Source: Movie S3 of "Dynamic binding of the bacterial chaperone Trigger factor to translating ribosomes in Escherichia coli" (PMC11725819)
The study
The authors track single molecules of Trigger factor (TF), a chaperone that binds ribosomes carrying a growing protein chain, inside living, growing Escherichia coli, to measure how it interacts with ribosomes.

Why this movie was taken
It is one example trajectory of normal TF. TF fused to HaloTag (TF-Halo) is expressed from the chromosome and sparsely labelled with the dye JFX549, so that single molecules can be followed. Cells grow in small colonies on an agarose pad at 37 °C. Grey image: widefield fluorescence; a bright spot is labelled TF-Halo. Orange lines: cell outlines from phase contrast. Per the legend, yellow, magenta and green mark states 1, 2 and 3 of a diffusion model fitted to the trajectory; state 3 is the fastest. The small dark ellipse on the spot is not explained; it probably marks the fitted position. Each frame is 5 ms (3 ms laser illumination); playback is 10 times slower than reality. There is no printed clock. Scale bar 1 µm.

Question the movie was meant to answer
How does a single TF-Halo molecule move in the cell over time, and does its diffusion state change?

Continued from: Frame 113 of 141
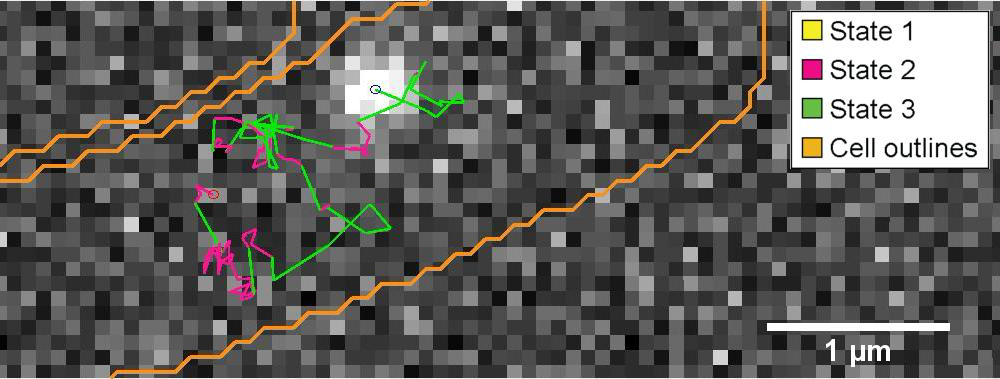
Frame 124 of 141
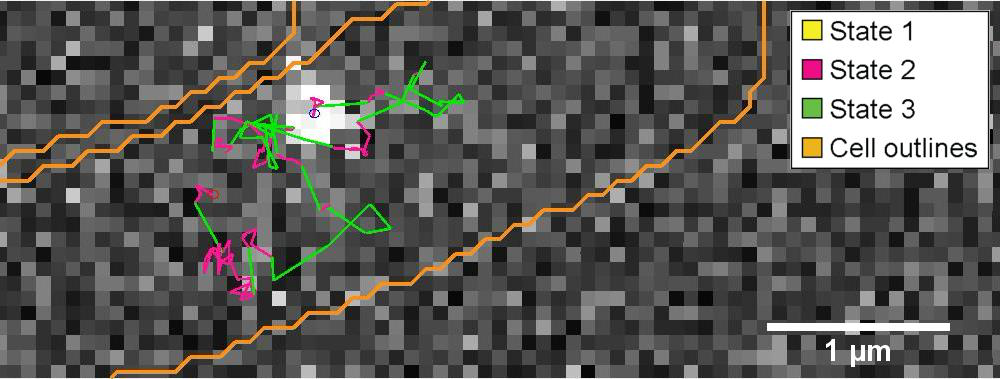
TF-Halo has probably been caught again, in one of the tightest holds of the track. The eight-step free run ends with three state-2 steps of about 0.05–0.07 µm. One state-3 step of about 0.3 µm along the cell follows, toward the area where TF kept reversing earlier. For the next seven steps, about 35 ms, TF stays in state 2 within roughly 0.1 µm, about 0.25 µm from the neighbour-facing edge.

Even at my lower estimate of 1.3 µm²/s, free TF would typically spread about 0.4 µm in that time. The hold corresponds to roughly 0.1 µm²/s or less, error included, which fits a translating ribosome better than a free subunit, though it is short and no nascent chain is labelled. The earlier 15 ms pause may have been a briefer encounter with another ribosome.

The signal dims and recovers while TF's position barely changes, so movement in depth or photon noise remains possible. No release is visible yet, and state 1 is still absent.

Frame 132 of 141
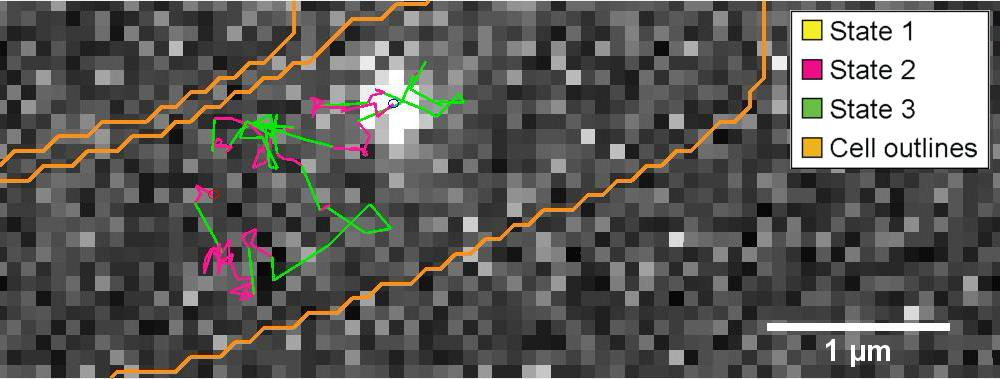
TF-Halo has probably left its tight hold, although the model keeps it in state 2 throughout. It stays put for two more steps, which makes the hold about 45 ms long. It then heads back along the cell over ground it crossed earlier, with one brief pause, and ends almost 0.45 µm away. The fluorescence is bright soon after it leaves and again at the end, and shifts with it, so the net movement is real.

A translating ribosome, even at 0.1 µm²/s, would usually cover only about 0.13 µm in 40 ms and would almost never cover this distance, so the last note's lean toward one applies to the hold and not to this drift. The later steps are mostly about 0.1 µm, and these eight average roughly 0.4 µm²/s. Brief release and recapture that the model merged is a likely reading; a free ribosomal subunit would also fit but is a scarce partner, and the similar direction of most steps may be chance.

The signal nearly disappears midway, probably through movement in depth, so the intermediate steps are uncertain. This again suggests state 2 covers more than ribosome-bound TF; state 1 remains absent.

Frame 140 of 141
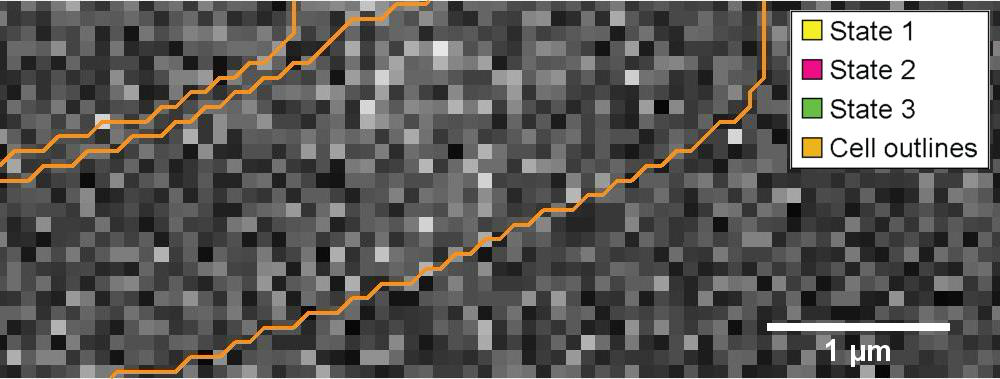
TF-Halo is probably free as its record ends: the last seven steps, about 35 ms, are all called state 3. Five steps of about 0.09–0.15 µm first take it back and then inward, toward the edge away from the neighbour. It then reverses with steps of about 0.24 and 0.3 µm. The average is near 1.5 µm²/s, close to recent free runs. The signal nearly vanishes before the reversal, so the middle positions are weak, but its recovery supports the return.

The track then stops. No distinct spot remains, only perhaps a faint, broad haze around TF's last position, so TF may have left focus as well as bleached or gone dark; this is no sign of release or degradation.

Over about 0.7 s TF alternated between states 2 and 3, with twelve runs of each: about 40 ms on average in state 2 and about 18 ms in state 3. In the study's scheme that is repeated short binding to ribosomes carrying nascent chains between free excursions. State 1, the long binding, never appeared, so nothing here shows a stably engaged TF. The compact holds still fit translating ribosomes; the looser state-2 stretches fit them poorly. One molecule cannot give binding times.

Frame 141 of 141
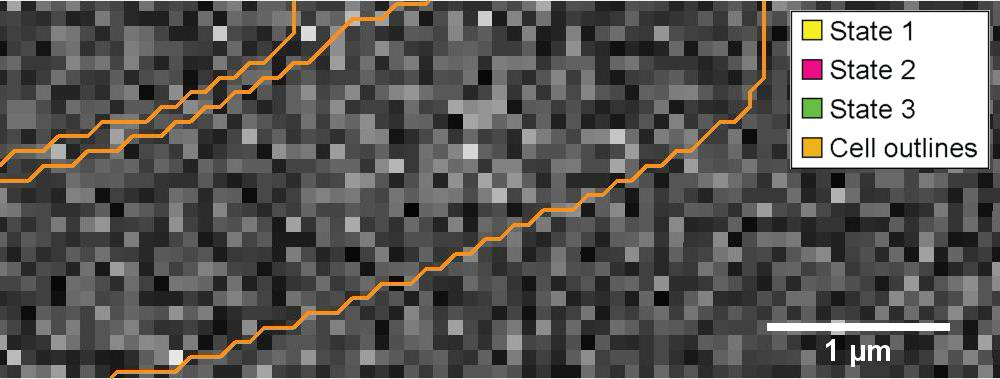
TF-Halo does not reappear as a spot: for a second frame there is no fitted position, so nothing new can be said about its motion or binding. Only a weak, broad excess may remain in this part of the cell, hardly above noise. An earlier spell was similarly dim and then recovered, so TF drifting out of focus remains as plausible as bleaching or a dark dye state, and two frames, 10 ms, cannot separate them. The molecule itself is probably still in the cell and working as before, among the many unlabelled TF copies.

No other labelled TF is evident in this part of the cell, as expected from sparse labelling, which supports reading the track as one molecule. Because the signal ended during a state-3 run, the length of that last free excursion is only a minimum. The track therefore shows repeated switching between states 2 and 3, but the ribosomes themselves stay unseen.

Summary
TF is a chaperone that binds ribosomes near the exit tunnel, protects emerging chains, and leaves to rebind elsewhere. Its mobility can therefore hint at binding, although neither ribosomes nor chains are labelled here. In the study's companion tracks, state 3 is free TF, state 2 short and state 1 long binding to ribosomes carrying nascent chains. One TF-Halo molecule stayed mostly slow for about 210 ms, in state 2, interrupted by single state-3 steps near 20 and 170 ms. It then probably let go, moving fast for six steps (210–240 ms). Short pauses and jumps followed until about 285 ms, then a compact hold of about 45 ms. From about 375 to 455 ms, it mostly reversed in state 3 on the neighbour's side of the cell, paused for about 20 ms, then jumped away. It slowed again for about 45 ms, moved fast from about 500 to 560 ms with one brief pause, and held tightly at about 580–625 ms. It then drifted in state 2 and ended in state 3. Its signal vanished at about 695 ms, through bleaching, a dark state or defocus. The pattern suggests repeated brief encounters with ribosomes between free excursions.

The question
Yes: this molecule's assigned diffusion state changed repeatedly, between states 2 and 3, with twelve runs of each (about 40 ms on average in state 2, 18 ms in state 3); state 1 never appeared. TF-Halo alternated between compact wandering and jumps of up to about 0.36 µm per 5 ms, with many reversals and no sign of directed transport. Frames 6–24, 59–67 and 118–126 show holds; 44–49 and 106–113 show sustained fast motion; 50–58 show rapid alternation. The movie answers clearly how this track moved and was classified, but only partly what the switches mean. Short runs, movement in depth and noisy fits make individual labels weak. It shows no partner directly and cannot give typical binding times.

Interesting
1. State 2 looked mixed. Holds at about 285–330 and 580–625 ms give 0.1 µm²/s or less, close to translating ribosomes (0.03–0.06, PMC8986856) once fit error is allowed for, but the motion at 335–375 and 615–655 ms gives about 0.4. Brief releases may have been merged into state 2; free subunits move at 0.3–0.7 µm²/s but are only 6–7% of the pool (PMC8986856). Moderate confidence in the difference, low in its cause. Compare with tracked 30S and 50S subunits, and alter translation with kasugamycin or chloramphenicol.

2. Pauses of 10–15 ms near 240–275 ms could be TF sampling ribosomes without engaging. The study's example track of the poorly binding mutant (TF FRK/AAA) stays in state 3 and has no comparable pair or triple of short steps in nearly 100, which fits. Low to moderate confidence, because that is one track. Many mutant tracks and simulated free diffusion with matched noise would test it. The translation factor EF-P is known to bind ribosomes for only about 7 ms (PMC5461404), so such brief contacts are possible.

3. For about 45 ms (375–425 ms), TF kept reversing within about 0.3 µm despite state-3 labels. The mutant track never stayed so compact over the same time; its stretches typically spanned about 0.8 µm. The membrane, nucleoid or local ribosome crowding could limit TF, or poor fits could inflate slow, bound motion. Low confidence in the cause. Three-dimensional tracking with nucleoid and ribosome labels, across many molecules, would separate these.

